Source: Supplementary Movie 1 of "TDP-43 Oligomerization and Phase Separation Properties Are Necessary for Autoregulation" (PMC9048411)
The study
The authors use purified TDP-43, human cell lysates and stable HEK293 cell lines to ask how TDP-43 self-assembly, phase separation and RNA binding relate to the control of its own expression. TDP-43 binds a region in the 3' UTR of its own transcript that includes a 34-nucleotide sequence, CLIP34.

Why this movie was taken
It is the no-RNA condition in a set of three; the other two add CLIP34 or a non-specific control RNA, A(CA)18. Purified full-length TDP-43 (4 µM) is filmed at 150 mM NaCl. There are no cells. The image is a single greyscale panel; the related figure uses brightfield, and no fluorescent marker is stated for the movie. The objects of interest are TDP-43 condensates. The printed clock (h:min:s) runs from 0 to about 1 h 00 min 20 s over 89 frames, on average about 41 s apart. Scale bar 25 µm.

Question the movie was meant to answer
Without RNA, how do the number, size, shape and contacts of TDP-43 condensates behave over about an hour?

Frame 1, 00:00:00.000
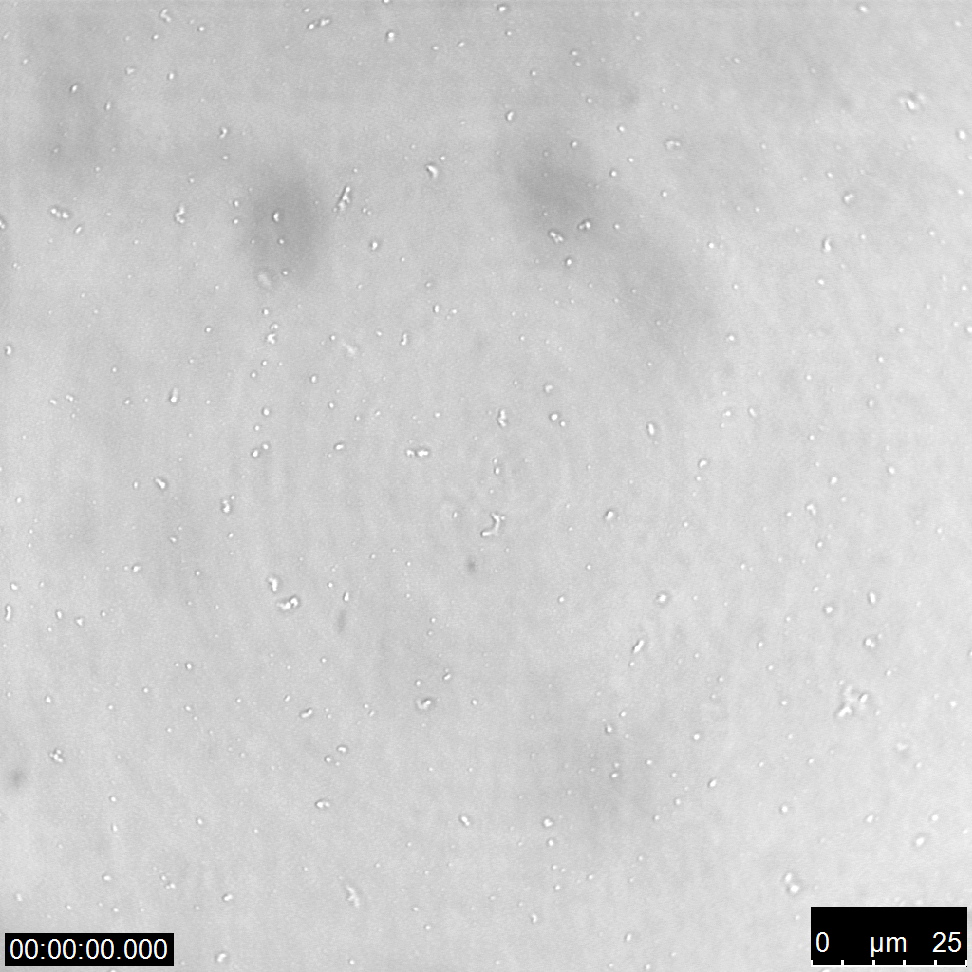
TDP-43 is a mostly nuclear RNA-binding protein. Its N-terminal domain links molecules head to tail, two RRM domains grip RNA (typically UG-rich), and a disordered, glycine-rich C-terminal domain makes the weak, many-partner contacts that drive condensation. In cells it limits its own level by binding the 3' UTR of its transcript, which includes CLIP34. Here the RRMs have no RNA to hold, so the movie tests what protein-protein contacts do alone at 4 µM and near-physiological salt, the baseline against which the two RNAs are compared.

TDP-43 has already demixed when the clock starts: hundreds of refractile condensates, seen by refractive contrast alone, are scattered through the field, so nucleation came before filming. Most are single, roughly round bodies of about a micrometre or less. Others are already joined into short chains, bent rods and small branched clusters a few micrometres long, in which separate lobes can still be made out. Freely flowing droplets would round up after touching, so these shapes suggest that condensates stick faster than they fuse, probably because their material is viscous or partly gelled. One frame cannot exclude fusion caught midway; whether the lobed clusters relax or keep growing by adhesion will distinguish the two.

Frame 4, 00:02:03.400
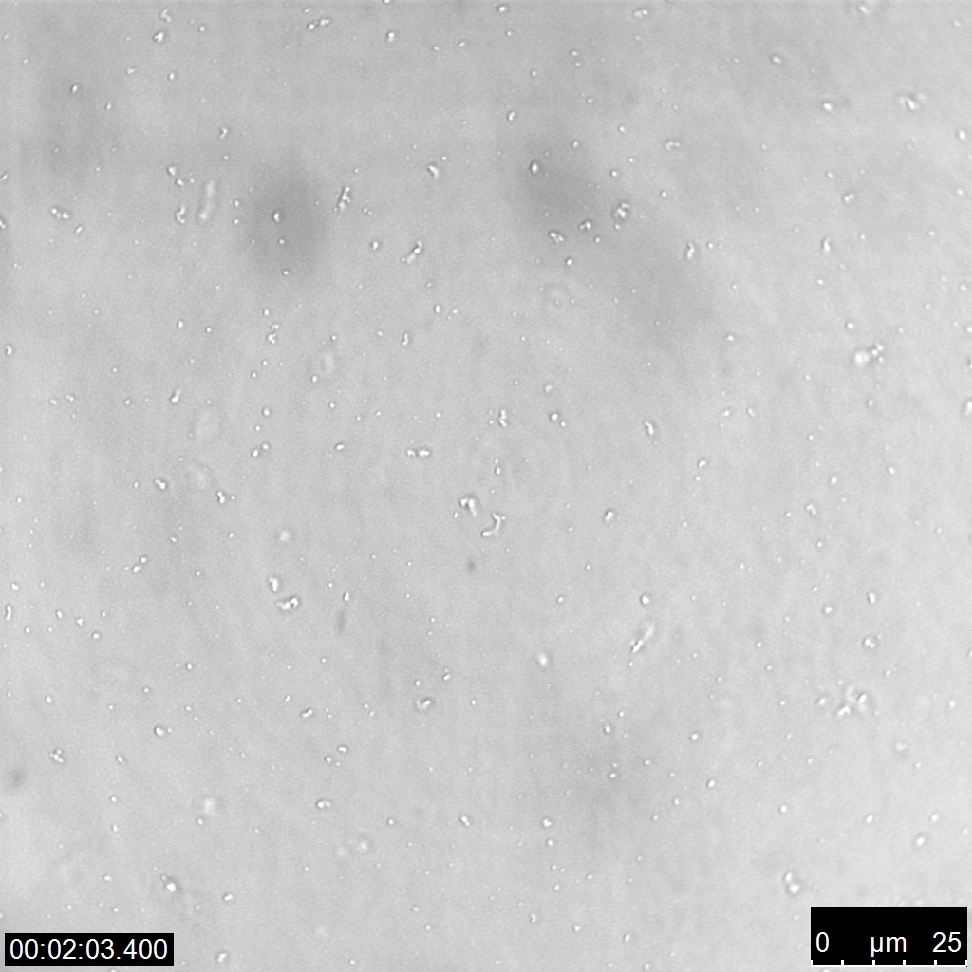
TDP-43 condensates are accumulating at the imaged plane mainly by delivery from the solution above, probably by settling of protein-dense bodies. Several multi-lobed clusters have arrived in two minutes, at least one apparently passing from a blurred to a sharply focused state between frames, and other blurred bodies still hover out of focus. Because many arrive with their lobes already joined, sticking evidently also happens in suspension. The rise in number here therefore need not mean new nucleation.

Most condensates already in place keep their positions, so they are probably adhering to the surface, although a few have shifted or left. Their shapes hold too: the bent rod near the middle of the field neither rounds up nor shortens, and a newly landed cluster next to it stays distinct. One short rod now looks longer, perhaps through a cluster joining its end. This favours slow-relaxing, adhesive material over rapidly fusing liquid, though two minutes cannot exclude slower fusion, and surface pinning could also hold shapes.

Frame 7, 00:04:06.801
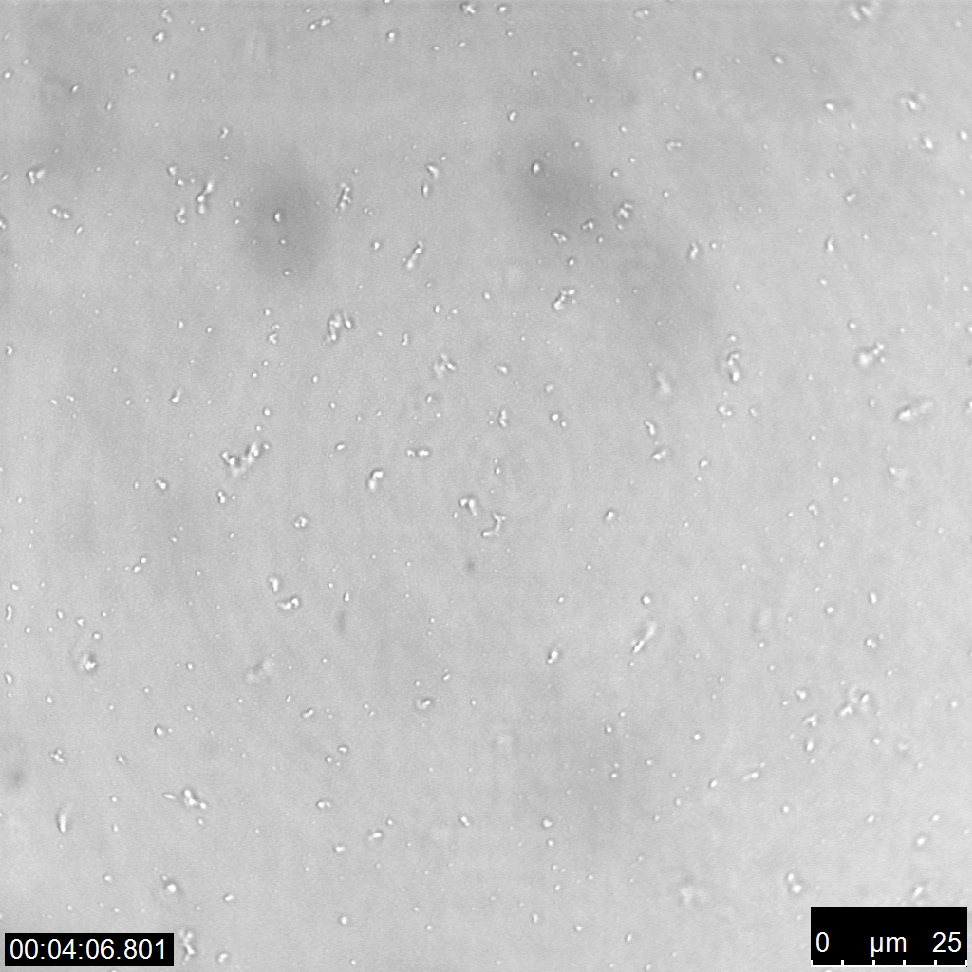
TDP-43 clusters keep raining onto the imaged plane, and the larger structures are still built by adhesion rather than fusion. Blurred bodies hovering two minutes ago, such as the elongated one beside the upper-left clusters, are now in focus as multi-lobed clusters, which strengthens the settling explanation. New blurred bodies have appeared, so the solution above is still supplying material. Many newcomers are already several micrometres long, consistent with collisions and sticking in suspension before they land.

Contacts also form at the surface: left of centre, one cluster landed in the first 41 s, and in the last 41 s a second came down between it and a small resident condensate, making a knobbly chain about 7 µm long in two steps. The first lobes did not move toward the second, but the chain is too new to show whether it will compact. The central bent rod and its neighbour remain separate and unrelaxed after two more minutes. C-terminal domain contacts probably bind condensate surfaces together while internal rearrangement stays too slow to round them, though surface adhesion could still contribute. Most small single condensates are unchanged, so there is no clear sign of coarsening by molecular exchange.

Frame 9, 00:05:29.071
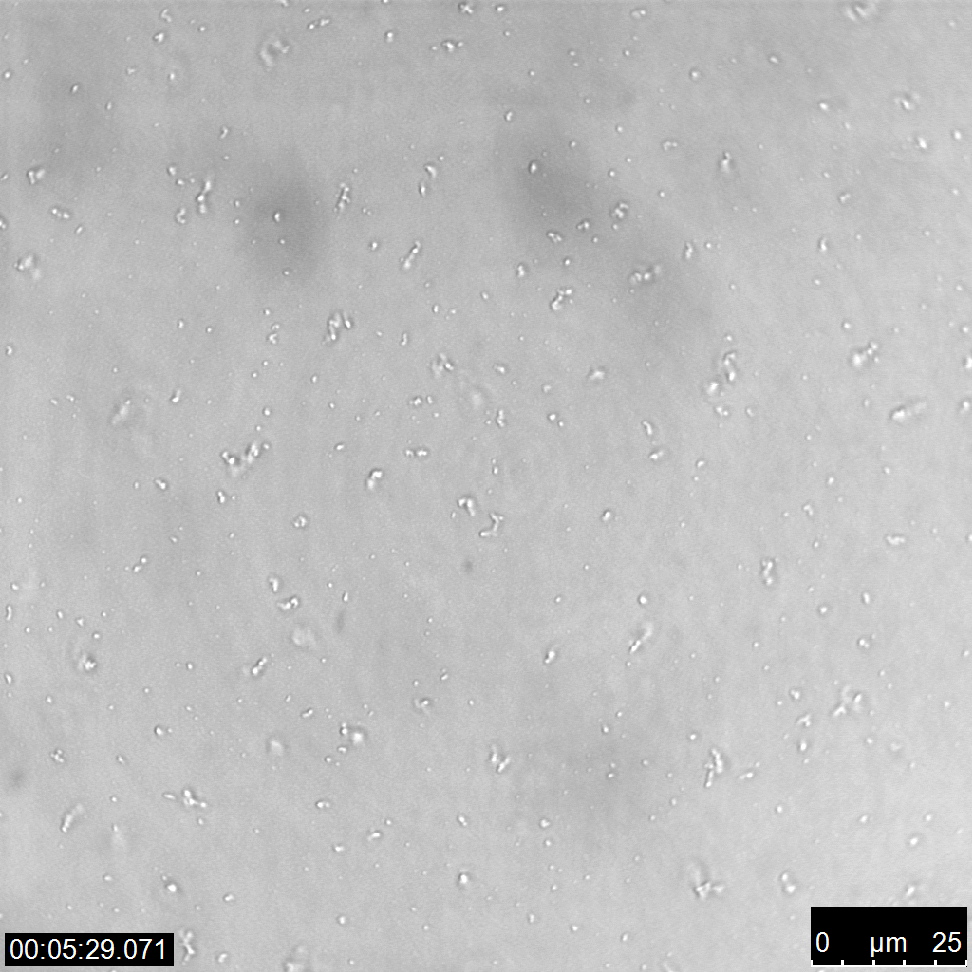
TDP-43 clusters are still building in suspension and then settling, and each now completes its last approach quickly. The hovering body in the lower-left part of the field became a sharp, knobbly rod within about 41 s, then kept its shape for the next 41 s. A branched cluster near the lower right also came into focus and stayed. Several other multi-lobed clusters are new. Sinking speed rises steeply with size, so settling probably favours large clusters, and the imaged population may overstate how much of the protein is clustered.

Landing does not always fix a cluster at once: near the lower left edge, a short upright body became a longer, tilted one in the first 41 s and then held. It may have tipped onto its side or gained a partner. Another cluster has come close to a small resident pair, but it is still blurred, so contact is uncertain. The central bent rod and the seven-micrometre chain remain unrelaxed, extending the evidence for slow fusion.

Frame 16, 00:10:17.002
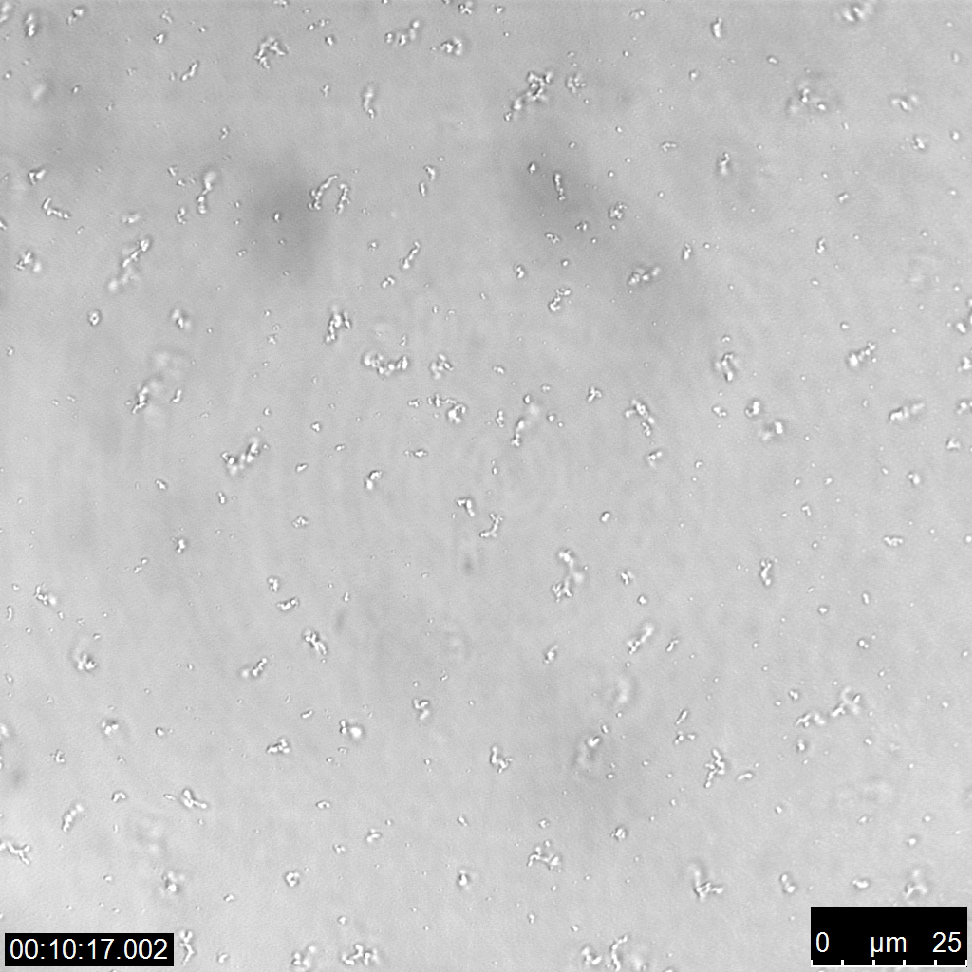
TDP-43 aggregation has moved up a scale: the clusters now arriving are themselves large, branched assemblies, probably formed in suspension when clusters meet and stick to other clusters. Several newcomers span about 7 to 10 µm, with open arms and gaps that coalescing liquid would be expected to close. In the lower left, the blurred body beside a resident pair sharpened into a lobed cluster in under a minute and a half, then kept its outline for more than three minutes. Another newcomer went from elongated to compact soon after landing, more likely by tipping over than by fusing, since its shape then held.

An arched chain has landed against or very near an upright resident cluster, and both keep separate lobes. The central bent rod and the older seven-micrometre chain still have not relaxed. The finest isolated bodies look sparser in the lower left; capture by clusters, dissolution or slight defocus could explain this. Blurred assemblies still overhead show that the supply continues.

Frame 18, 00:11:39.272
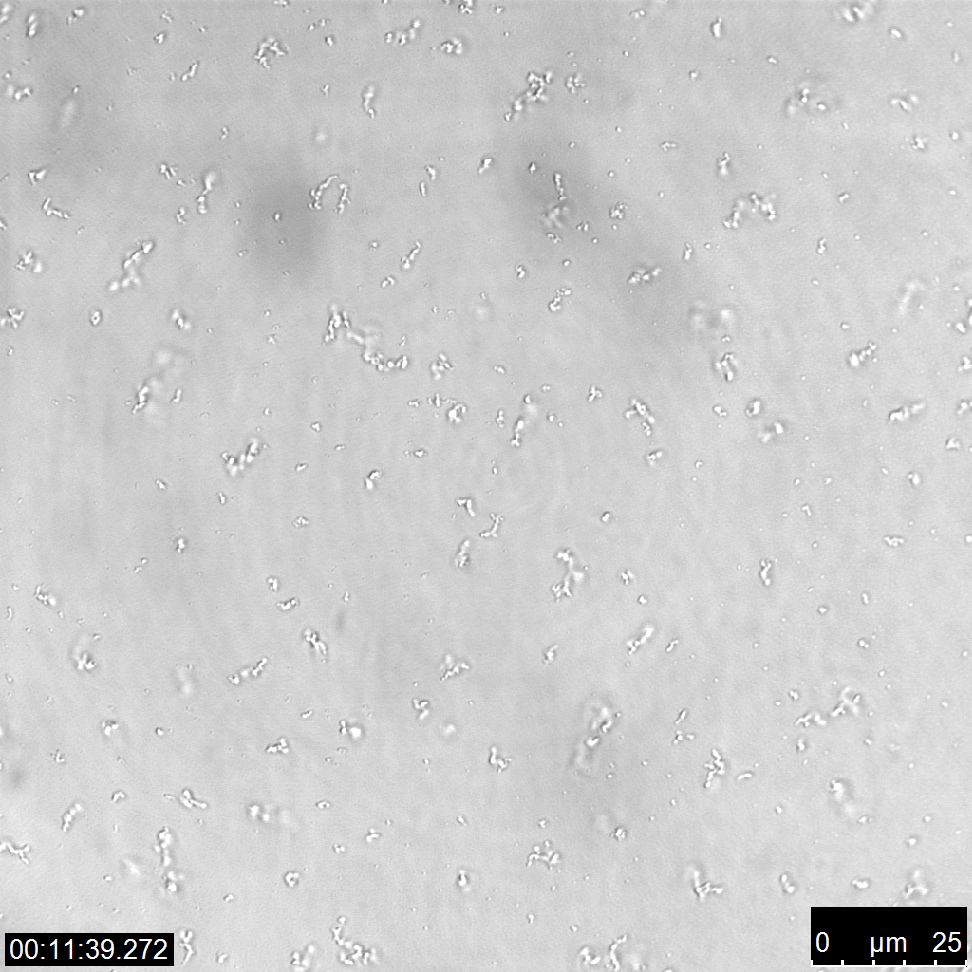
TDP-43 clusters are now linking across the surface: material arriving from above lands against residents and spans the gaps between them, rather than the residents moving together. Left of centre, a newcomer has come down between two settled clusters within the last 41 s or so, leaving a nearly continuous, lobed chain about 15 µm long. The new middle part is still soft in focus, so it probably stands partly above the surface and its bonds at each end are not proven. Neither resident shifted, so no visible contraction pulled them together. In the lower left, a blurred body came partly into focus, then swung upright against a resident cluster, making a chain of about 10 µm. It was evidently still free to turn until late in its descent.

Some clusters seem to be held at one end only. Two rods had a blurred end that has now sharpened, probably as hanging lobes tilted down to the surface without the lobes merging. In the upper right, an open branched assembly about 8 µm across also came into focus in the last 41 s, already built. The central bent rod is still unrelaxed and stays separate from a new arrival below it. Adhesion still outpaces fusion, although overlap in projection cannot prove that each apparent contact is a bond.

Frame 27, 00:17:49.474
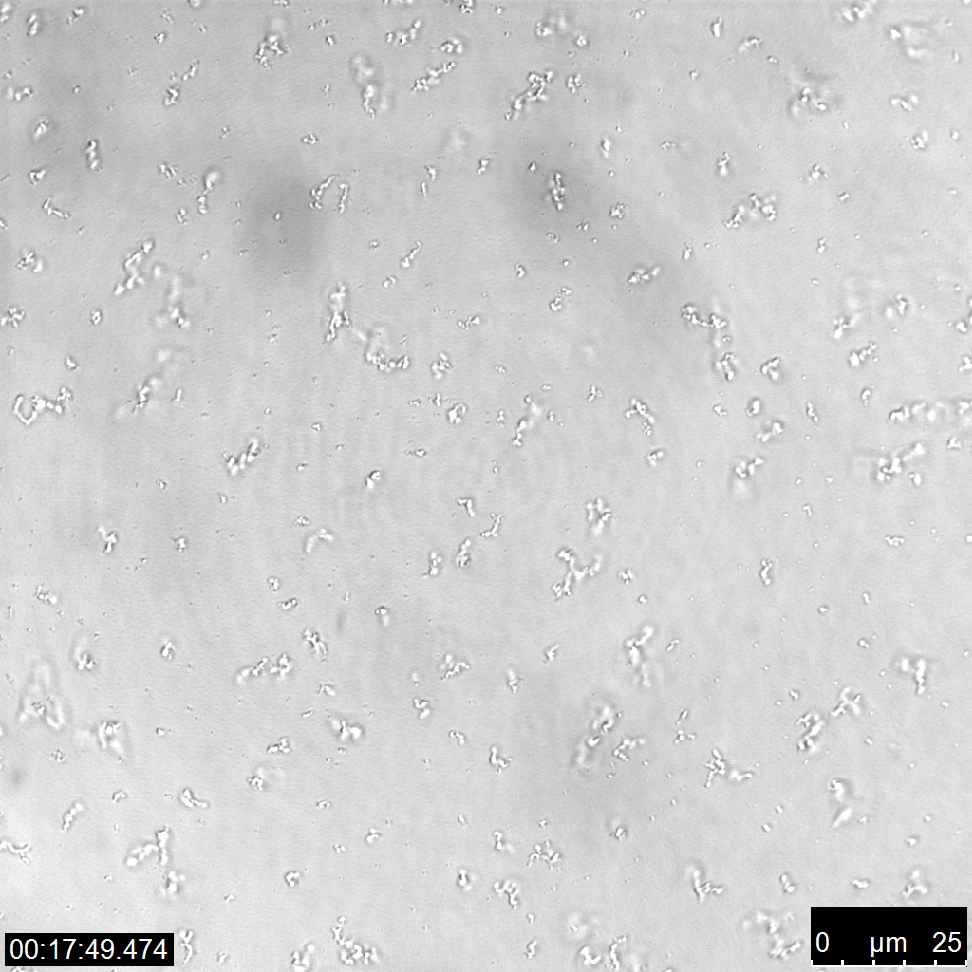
TDP-43 clusters are now building upward as well as across the surface, and the resulting branched structures are stiff enough to hold their shape. Delivery also surges: from about 15 to 18 min, new material covers roughly twice as much fresh area per step as in the minutes just before. A ready-made open assembly about 9 µm across lands at the left edge, and others land at the right edge and near the top. A large open assembly came down near the lower left edge in about two to three minutes, and its upper arm has stayed out of focus with almost the same outline since. A blurred arm in the left-hand part of the field has likewise persisted for six minutes. So, contrary to my earlier reading, not all blurred material is still falling; some probably stands above the surface, supported by its neighbours.

Capture still comes in discrete sticking steps. In the lower left, one arm joined an upright resident within about 41 s, and another cluster extended a rod to about 9 µm within two minutes; both then kept their lobes for four to five minutes. On the right, a hovering pair settled as an arched chain against or beside a resident. The central bent rod remains unrelaxed, so solid-like or very viscous contacts now look likelier than slow liquid fusion.

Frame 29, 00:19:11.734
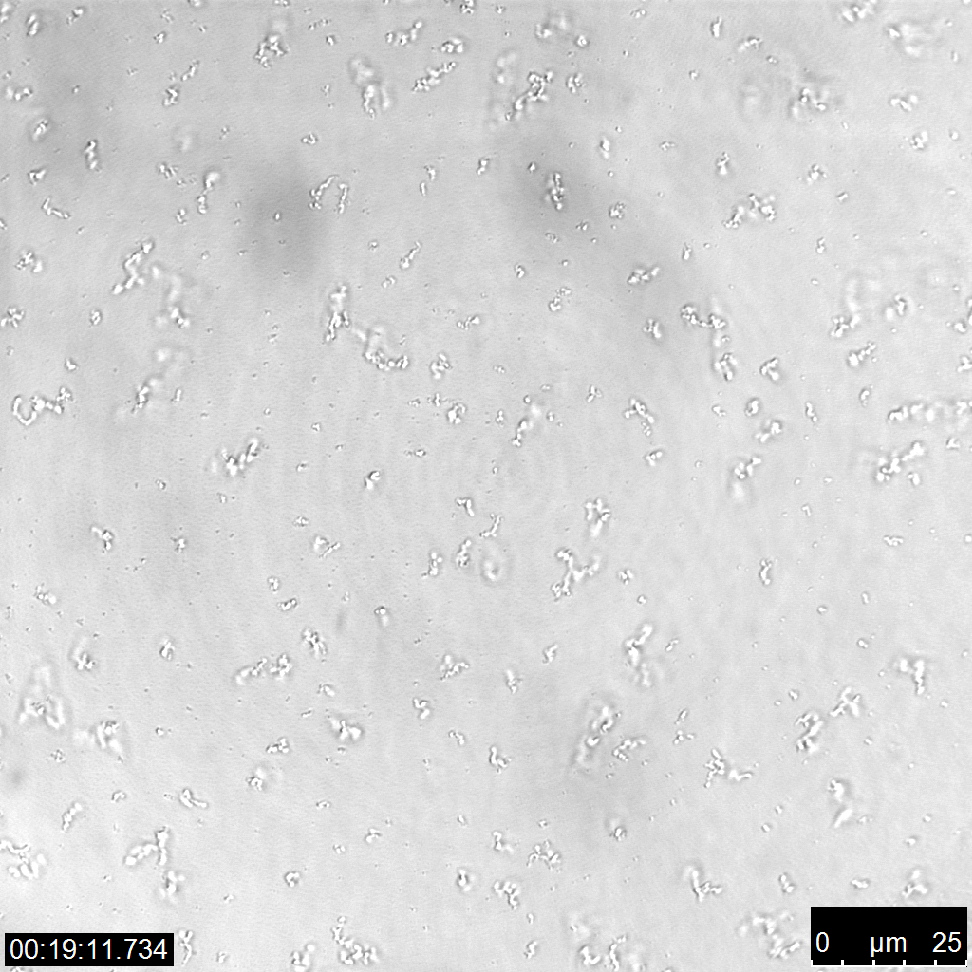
TDP-43 assemblies are being carried sideways as well as sinking, and this brings them up against settled clusters where they can stick. Several blurred bodies appear to have shifted by several micrometres, in a broadly shared direction, over the last 41 s, which suggests slow flow in the solution rather than attraction between clusters. One of them probably supplied the new lobes and blurred arm on the slanted resident left of centre. Another cluster landed beside a resident near the lower left edge in the same step, and a larger hovering assembly now lies alongside a branched resident near the top, contact uncertain.

A hovering boomerang-shaped cluster below and left of centre became a compact body with a side arm within the first 41 s, probably by tipping as it settled, and then held that shape. A small resident at left also pivoted, so not every settled cluster is firmly anchored. Most older chains and standing arms are unchanged, so adhesion still adds material without visible rounding.

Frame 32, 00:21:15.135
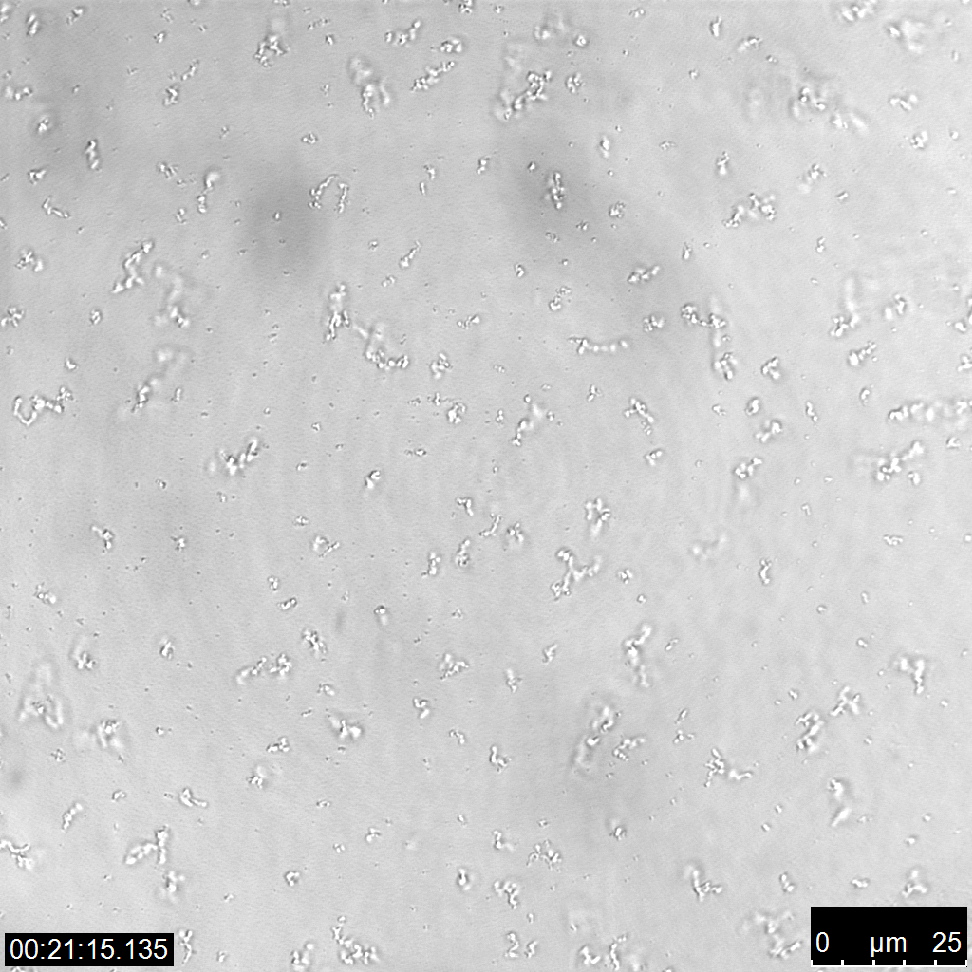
TDP-43 assemblies brought in by the last bout of drift and settling are now docking, and more of the new growth comes from clusters joining residents. The large assembly hovering beside the branched resident near the top has dropped its lower end into focus against that resident, making a contact I called uncertain look likely; its upper part is still raised. At the lower left edge, the newcomer and its resident became one knobbly chain within about 41 s, more likely by swinging and tilting than by fusing, since lobes remain distinct.

A beaded chain about 9 µm long came into focus right of centre within about 80 s, then held its shape for the next 41 s. Its separate beads suggest end-to-end sticking without much internal flow. A blurred body near the centre apparently drifted several micrometres and settled as a lobed cluster. Elsewhere, including most of the lower left, clusters and standing arms barely changed, so contacts persist without visible coarsening. Another blurred assembly shows supply continues.

